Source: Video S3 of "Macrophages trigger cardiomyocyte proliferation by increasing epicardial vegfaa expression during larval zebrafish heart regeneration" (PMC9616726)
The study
The authors use a laser to injure the tip (apex) of the heart ventricle in living, anaesthetised zebrafish larvae 72 h after fertilization, follow the heart for up to 48 h, and test what macrophages do in heart repair.

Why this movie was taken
It is part of the basic description of the laser lesion, made to compare it with injuries used in adult zebrafish and mammals. The larva is Tg(myl7:h2b-GFP;myl7:mKateCAAX): both markers are made in cardiomyocytes. The cell membrane (sarcolemma) is grey-white; chromatin, and so each nucleus, is on a colour scale from blue (low intensity) through magenta to yellow (high). Macrophages are not labelled. Single panel, light-sheet microscopy synchronized to the heartbeat so the beating heart is captured at a set phase. A label and ellipse mark the laser lesion in the first frame. The clock shows hours post injury (hpi), 1.0 to 5.6; the methods give 3-5 min between scans. Scale bar 50 µm. Whether the view is a projection is not stated for this movie.

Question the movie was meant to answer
What happens to cardiomyocytes and their nuclei in the first hours after a laser injury, when, and where relative to the lesion?

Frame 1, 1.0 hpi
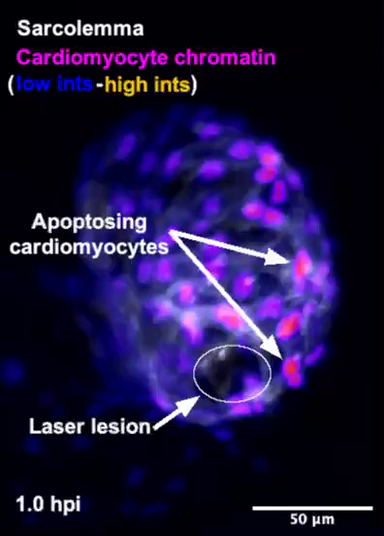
The larval zebrafish ventricle is a thin-walled pump. By 3 days its outer wall is known to be about one cardiomyocyte thick, with muscular ridges (trabeculae) starting to form inside. Junctions couple the cardiomyocytes mechanically and electrically, so losing a patch of them threatens both wall integrity and conduction. The membrane marker outlines these cells; H2B-GFP sits in their nucleosomes, so a nucleus brightens as its chromatin compacts. Endocardium, epicardium and macrophages are present in such hearts but unlabelled here. The experiment asks whether damage stops at the cells the laser hit or whether neighbours die later.

One hour after injury, the apex has lost a patch of muscle roughly 30 µm across, only a few cells wide: the lesion is mostly empty of nuclei and holds only faint membrane signal, perhaps debris. Cardiomyocytes around it persist, and the rest of the ventricle keeps its mesh of membranes and oval nuclei. The authors mark two cardiomyocytes as apoptosing, one close beside the lesion and one about 40 µm up the same flank. Their nuclei are bright but not yet visibly fragmented. Condensation would explain this, but other nuclei, some far from the lesion, are also fairly bright, so depth, overlap or reporter level could contribute. Their fate over time should settle it.

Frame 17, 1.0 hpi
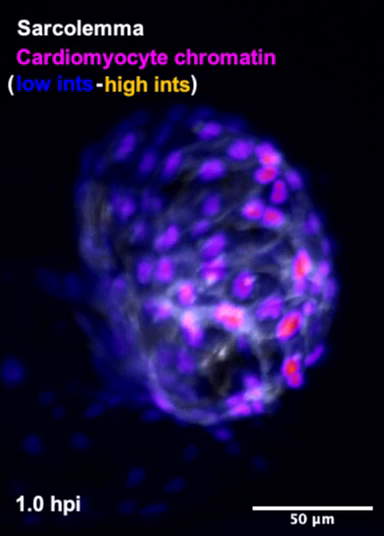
No time has passed: the clock still reads 1.0 hpi and the same cardiomyocytes hold the same positions and brightness, so neither death nor repair can be read from this interval.

The unobstructed view does clarify the wound. Cardiomyocyte membrane still curves around the outer edge of the apex, so the muscle gap is bordered by surviving cells on the tip side too. Whether that rim seals the wall is unclear, because layers at different depths may overlap. The bright membrane scraps inside the gap lack clear nuclei and are probably remnants of killed cells.

Between the two cardiomyocytes marked as apoptosing lies an unmarked one whose nucleus is about as bright, so brightness alone does not identify a dying cell. The marked nucleus nearest the lesion has a dimmer lobe beside it, which could be early fragmentation or simply a neighbouring nucleus. Subsequent shrinkage, break-up or loss would distinguish apoptosis from stable, bright chromatin.

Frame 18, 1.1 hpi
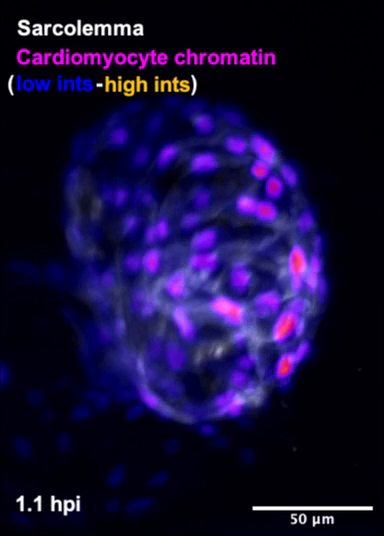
The surviving cardiomyocytes hold their places around the wound over these few minutes, with no clear cell loss and no measurable closure. The heart and the dim nuclei beyond it shift together by several micrometres, so this is drift or a slightly different beat phase, not muscle migrating. Membrane remnants still lie in the gap, so the killed cells' debris has not been cleared.

The two cardiomyocytes marked as apoptosing keep bright, smooth, oval nuclei. If they are committed to die, they are probably still before nuclear break-up, which in other cells usually follows chromatin condensation.

The dimmer lobe beside the nucleus nearest the lesion is no longer distinct. Several nuclei away from the wound lose similar bright caps or doubled edges at the same time, so imperfect alignment of the beating heart is likelier than fragmentation, weakening my earlier suggestion. The faint nuclei that now look more separate at the gap's tip-side edge could reflect the same change, and need not be cells entering the wound.

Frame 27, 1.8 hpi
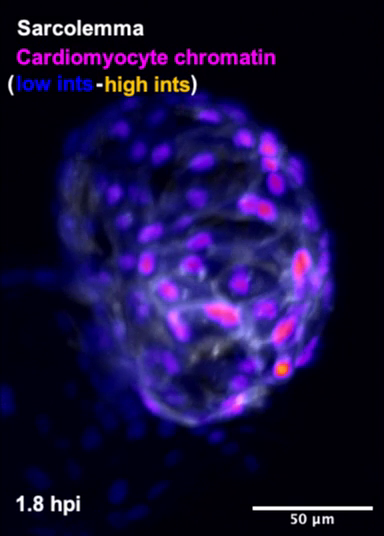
The cardiomyocyte bordering the lesion, one of the two marked as apoptosing, now appears to be compacting its chromatin. Over about 40 minutes its nucleus changes from an oval roughly 9 µm long to a rounder body of about 7 µm, with most of the shortening in the first few minutes, while its H2B-GFP signal, at first barely above its neighbours', climbs by about a quarter to become clearly the highest in the heart. The brightening builds over several scans and neighbouring nuclei do not match it, so a shift in beat phase is unlikely. Packing the same histones into less space would produce this. In apoptosis elsewhere, caspases drive such condensation before the nucleus breaks up. Necrotic shrinkage or entry into mitosis could look similar, and fragmentation would help decide.

The other marked cardiomyocyte, farther up the flank, and the unmarked nucleus between them stay oval without a comparable rise. Death is therefore not synchronous, and so far its visible signs are next to the wound. Debris remains in the gap, which has not clearly narrowed.

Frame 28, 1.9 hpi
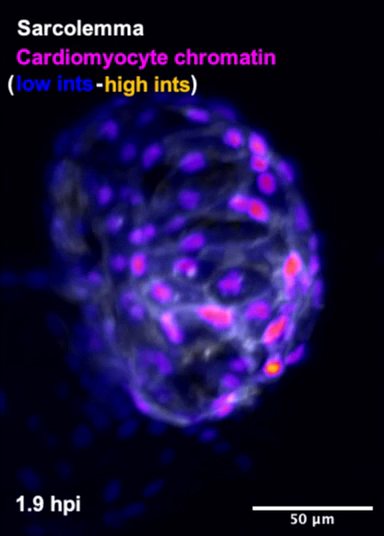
The condensing cardiomyocyte beside the lesion holds its chromatin compact through these few minutes: its nucleus remains the brightest in the heart, still a single small body of about 7 µm, with no separate fragments or paired daughter plates. This supports a sustained change, but it does not yet separate apoptosis from necrotic shrinkage or an early mitotic state. The cell has kept its spacing to the next cardiomyocyte up the flank, so it has not visibly been extruded or cleared.

The second marked cardiomyocyte, farther up that flank, shows a slightly brighter, more compact upper part of its nucleus. This could be the start of condensation, but the change is small and overlapping nuclei could produce it.

The wound has not measurably narrowed, and membrane remnants persist inside it. The whole heart and the dim nuclei beyond it shift sideways together by about 4 µm, which is drift rather than migration. A nucleus in mid-ventricle looks more lobed, but small alignment differences could explain that.

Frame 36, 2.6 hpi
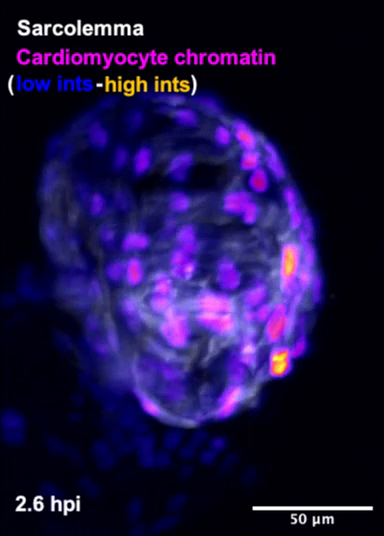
The second marked cardiomyocyte, about 40 µm up the flank, now brightens too. Its H2B-GFP signal climbs by about a quarter over several scans from about 2.2 hpi, while the unmarked nucleus between it and the wound shows no matching rise. Condensing chromatin would explain this, but membrane signal around the same cell rises alongside it, so the wall turning edge-on and stacking more material in view could contribute. If the cell is dying, damage does not spread strictly neighbour to neighbour; sublethal laser damage or local stress signals could both produce that.

The cardiomyocyte bordering the lesion stays condensed and very bright, as a single body until at least 2.5 hpi. More than half an hour without separating daughter chromatin makes mitosis less likely, though not excluded. Its two-lobed nucleus at 2.6 hpi is not secure evidence of fragmentation, because nuclei across the ventricle become striped or doubled in that same scan, as expected from imperfect heartbeat synchronization.

The wound itself is changing. Membrane scraps inside the gap shrink and lose some of their bright pieces, which suggests that debris is being removed, and a short membrane process appears on the gap's tip side. It could be surviving muscle reaching inward or a remnant uncovered as debris goes. The gap stays open.

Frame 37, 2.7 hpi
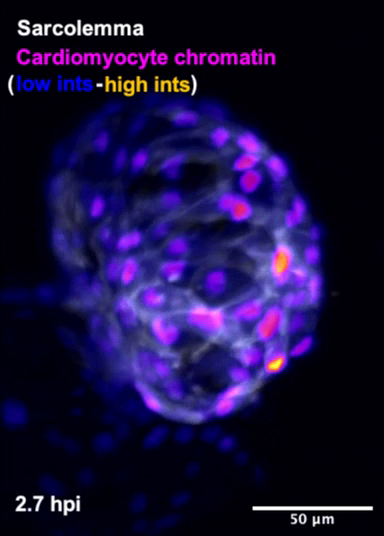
Both marked cardiomyocytes keep their bright chromatin through this interval, and neither has broken up. In this better-aligned scan, nuclei across the ventricle regain single, smooth outlines. The nucleus beside the lesion also reads as one small, slightly flattened body, so its two lobes at 2.6 hpi were probably a synchronization effect, not fragmentation. It remains the brightest in the heart, with no separated daughter chromatin, which keeps mitosis unlikely.

The second marked cardiomyocyte, up the flank, still has a very bright core in an oval nucleus about 11 µm long. The signal survives the improved alignment, so its brightening is not a synchronization effect, but with little shrinkage and equally strong membrane signal around it, condensation is possible rather than shown. The unmarked nucleus between them stays oval and dimmer.

The spacing between the two marked cells is nearly unchanged from before the blurred scan, so neither has visibly been extruded. Surviving muscle still rims the gap, without measurable closure.

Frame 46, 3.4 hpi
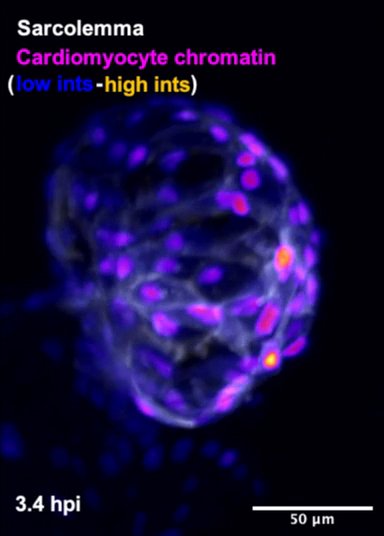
The wound now passes from debris towards repair. The membrane lump on the outer face of the tip-side rim disappears by about 3.3 hpi and the scraps inside the gap lose their brightest pieces, while membrane elsewhere in the heart keeps its signal, so bleaching does not explain the loss. Clearance by macrophages is the likely cause but they are unlabelled, and debris could also be washed or pushed away. At the same time a finger-like membrane process, about 10 µm long, stands out from the tip-side muscle into the gap and persists from scan to scan. This is probably a border cardiomyocyte reaching into the lesion; in adult zebrafish hearts, border-zone cardiomyocytes protrude into injured tissue [PMC12019606]. The gap is still open on both sides of it.

The two marked nuclei change little. Beside the lesion, the flattened nucleus rounds into a core of about 5-7 µm, still the brightest in the heart but no longer gaining signal. The dimmer halo around it carries membrane signal, so it is probably the body of the dying cell rounding up. A single dense body lasting well over an hour fits pyknosis much better than mitosis. Up the flank, the second nucleus is slightly shorter but no brighter, so its condensation has not visibly advanced. The unmarked nucleus between them stays elongated and dimmer.

Both marked cells remain in the wall about 43 µm apart, so neither has been cleared.

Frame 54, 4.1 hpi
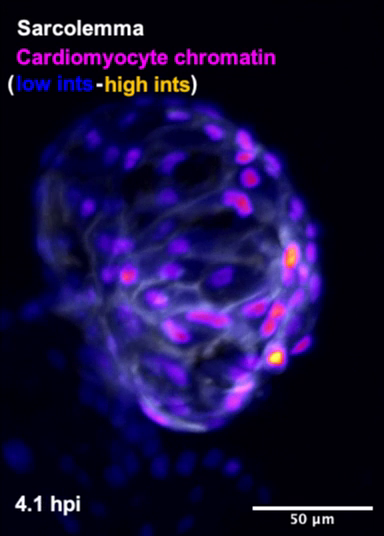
Surviving muscle extends farther into the wound. The finger-like process on the tip side broadens into a web of membrane and joins the muscle on the flank that carries the dying cell, leaving a dark channel between it and the opposite border. This looks like a cardiomyocyte spreading across the tip-side part of the gap. A turn of the wall could change the outline, but the web enlarges over several scans while the surrounding rim holds its shape. The rest of the gap remains open.

The unmarked nuclear body between the two marked cells also changes. After about 3.7 hpi it narrows at the middle and stays two-lobed through several scans, while most neighbouring nuclei keep single outlines, so one poorly synchronized scan cannot explain it. The whole body is about 16 µm long, against roughly 10 µm for other nuclei, and its lobes are about 7 µm apart, so two overlapping nuclei coming apart in the view is likelier than one nucleus deforming. Neither lobe brightens like the marked nuclei, and no condensed mitotic stage precedes the split.

The wound-edge cardiomyocyte remains pyknotic: its chromatin is still one dense body inside the rounded cell. The cell up the flank keeps bright chromatin but is again a narrow oval, so its death is slow or still unproven. The two marked cells stay about 42 µm apart.

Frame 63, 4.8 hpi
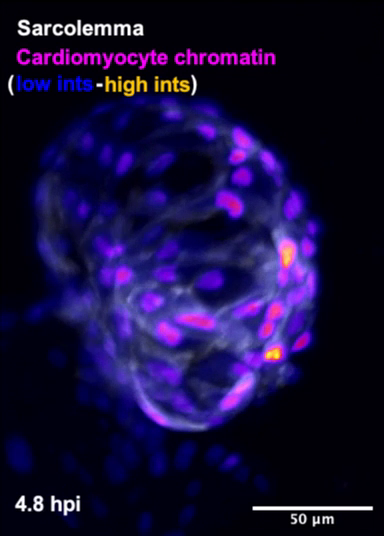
The cardiomyocyte beside the lesion now appears to be breaking down. Until about 4.3 hpi its chromatin is one round, dense body inside a membrane-bearing halo. In the next scan or two the halo shrinks, the chromatin flattens to about 8 by 5 µm, and a bright bud of membrane emerges just outside the wall beside it. By 4.8 hpi two very bright chromatin foci have become clearer and the bud has grown into a lumpy mass. Most neighbouring nuclei keep smooth outlines, so poor synchronization is unlikely, unlike at 2.6 hpi. After more than two hours of condensation, this fits blebbing with early nuclear fragmentation (karyorrhexis) better than mitosis, though the foci still touch. A faint round body 8-9 µm across, without muscle membrane, lies against the shed material in the last scans; it could be a phagocyte, but nothing labels it.

The marked cell up the flank keeps bright chromatin without a further rise or fragmentation, so it gives no new support for dying. The unmarked body between them keeps its two lobes.

In the wound, the membrane web now lines the tip-side margin of a darker, more rounded opening and approaches a spur of membrane from the opposite border. Muscle is probably bridging this side of the gap, although the main opening remains.

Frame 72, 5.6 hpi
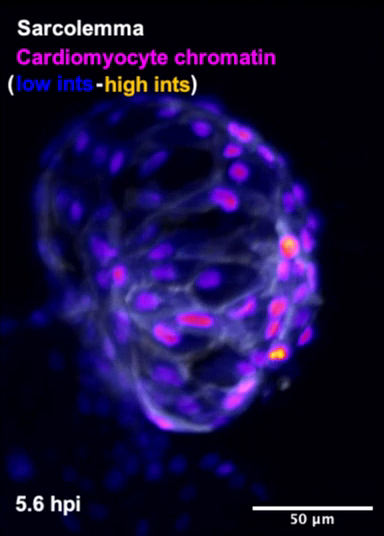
The wound-edge cardiomyocyte stays in a late stage of nuclear collapse. Its chromatin is a short, flattened body with two or more very bright foci that persist from scan to scan, which strengthens the case for karyorrhexis over poor synchronization. The foci still touch, so break-up is incomplete, and the nucleus remains in the wall.

The membrane it appears to have shed is now a separate, ring-like body 4-5 µm across with no bright chromatin. It changes position between scans while the wall stays still, so it is no longer fixed to the muscle. A fainter round outline sometimes surrounds it, as engulfment by a macrophage would give, but no marker here identifies one.

Up the flank, the second marked nucleus becomes a rounder body from about 5.2 hpi, dims slightly and does not fragment, so its apoptosis remains unproven here. The two lobes between the marked cells are now about 8 µm apart with a deeper constriction, which favours two separate nuclei without extra condensation.

The opening is partly bridged. Membrane from the tip-side muscle and the spur from the opposite border nearly meet, forming a strand along the tip side, and the dark opening is about a third smaller than at 3.4 hpi, though a turning wall could account for some of that. By 5.6 hpi delayed death next to the wound and the first reach of muscle across it are therefore under way together, with the main gap not closed.

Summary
The larval ventricle pumps with a thin wall of coupled cardiomyocytes, so losing a patch threatens both the seal and conduction. At 1.0 hpi the laser has left a gap about 30 µm across at the apex, with membrane remnants inside and surviving muscle around it, including on the tip side. Beside the lesion, one cardiomyocyte's nucleus shrinks from about 9 to 7 µm and is clearly the brightest in the heart by 1.8 hpi. It stays condensed for over two hours; just after 4.3 hpi it flattens, the cell's halo shrinks and membrane buds out beside it. Its chromatin then holds two or more bright, touching foci to 5.6 hpi, probably early karyorrhexis. A second marked cardiomyocyte about 40 µm up the flank brightens from about 2.2 hpi, then plateaus without fragmenting. Meanwhile debris in the gap dwindles, mostly by 3.4 hpi, and membrane from the tip-side muscle reaches into the gap, broadens and nearly joins the opposite border by 5.6 hpi. The main opening remains.

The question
After immediate loss at the lesion, one cardiomyocyte at its border condenses its chromatin by 1.8 hpi, stays pyknotic through 4.1 hpi and probably begins to fragment by 4.8-5.6 hpi. The second marked cell is less certain: its membrane signal rises with its chromatin, so a change of view could contribute, and in another released movie that appears to show this same heart a bright nucleus at that site is still whole at 11.4 hpi. Visible late damage is therefore local and limited to one convincing cell and one possible one. Apoptosis is the authors' label: without a caspase or membrane-integrity marker, necrotic shrinkage remains possible. Most other cardiomyocytes keep intact nuclei, and some at the border start to bridge the wound while their neighbour is still dying. The 2.6 hpi scan is poorly synchronized, so its two-lobed nucleus is not evidence of fragmentation. One heart cannot show how common any of this is.

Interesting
1. Muscle seems to reach across the tip side of the gap from about 3 hpi, before the dying border cell is gone. The authors mark cell adhesion at this spot in the other movie, which supports the reading. Border cells may not need a cleared wound to protrude. I am fairly sure of the protrusion, less of a finished join. Mosaic membrane labels and a junction marker such as N-cadherin would test it.

2. The dying cell appears to shed membrane outward just after 4.3 hpi, before its nucleus leaves the wall; the piece rounds up to 4-5 µm and comes loose. The authors label debris removal here in the other movie. Blebs may be what recruits or feeds a phagocyte. Photoconverting the dying cell and labelling macrophages would trace source and uptake.

3. Bright membrane debris falls to less than half between 1.8 and 3.4 hpi as the protrusion becomes clear, while membrane elsewhere keeps its signal. Clearance may free space for muscle, or the two may simply coincide. My confidence in the order is moderate, because remnants can hide early protrusions. Three-dimensional imaging with and without macrophages would test it.

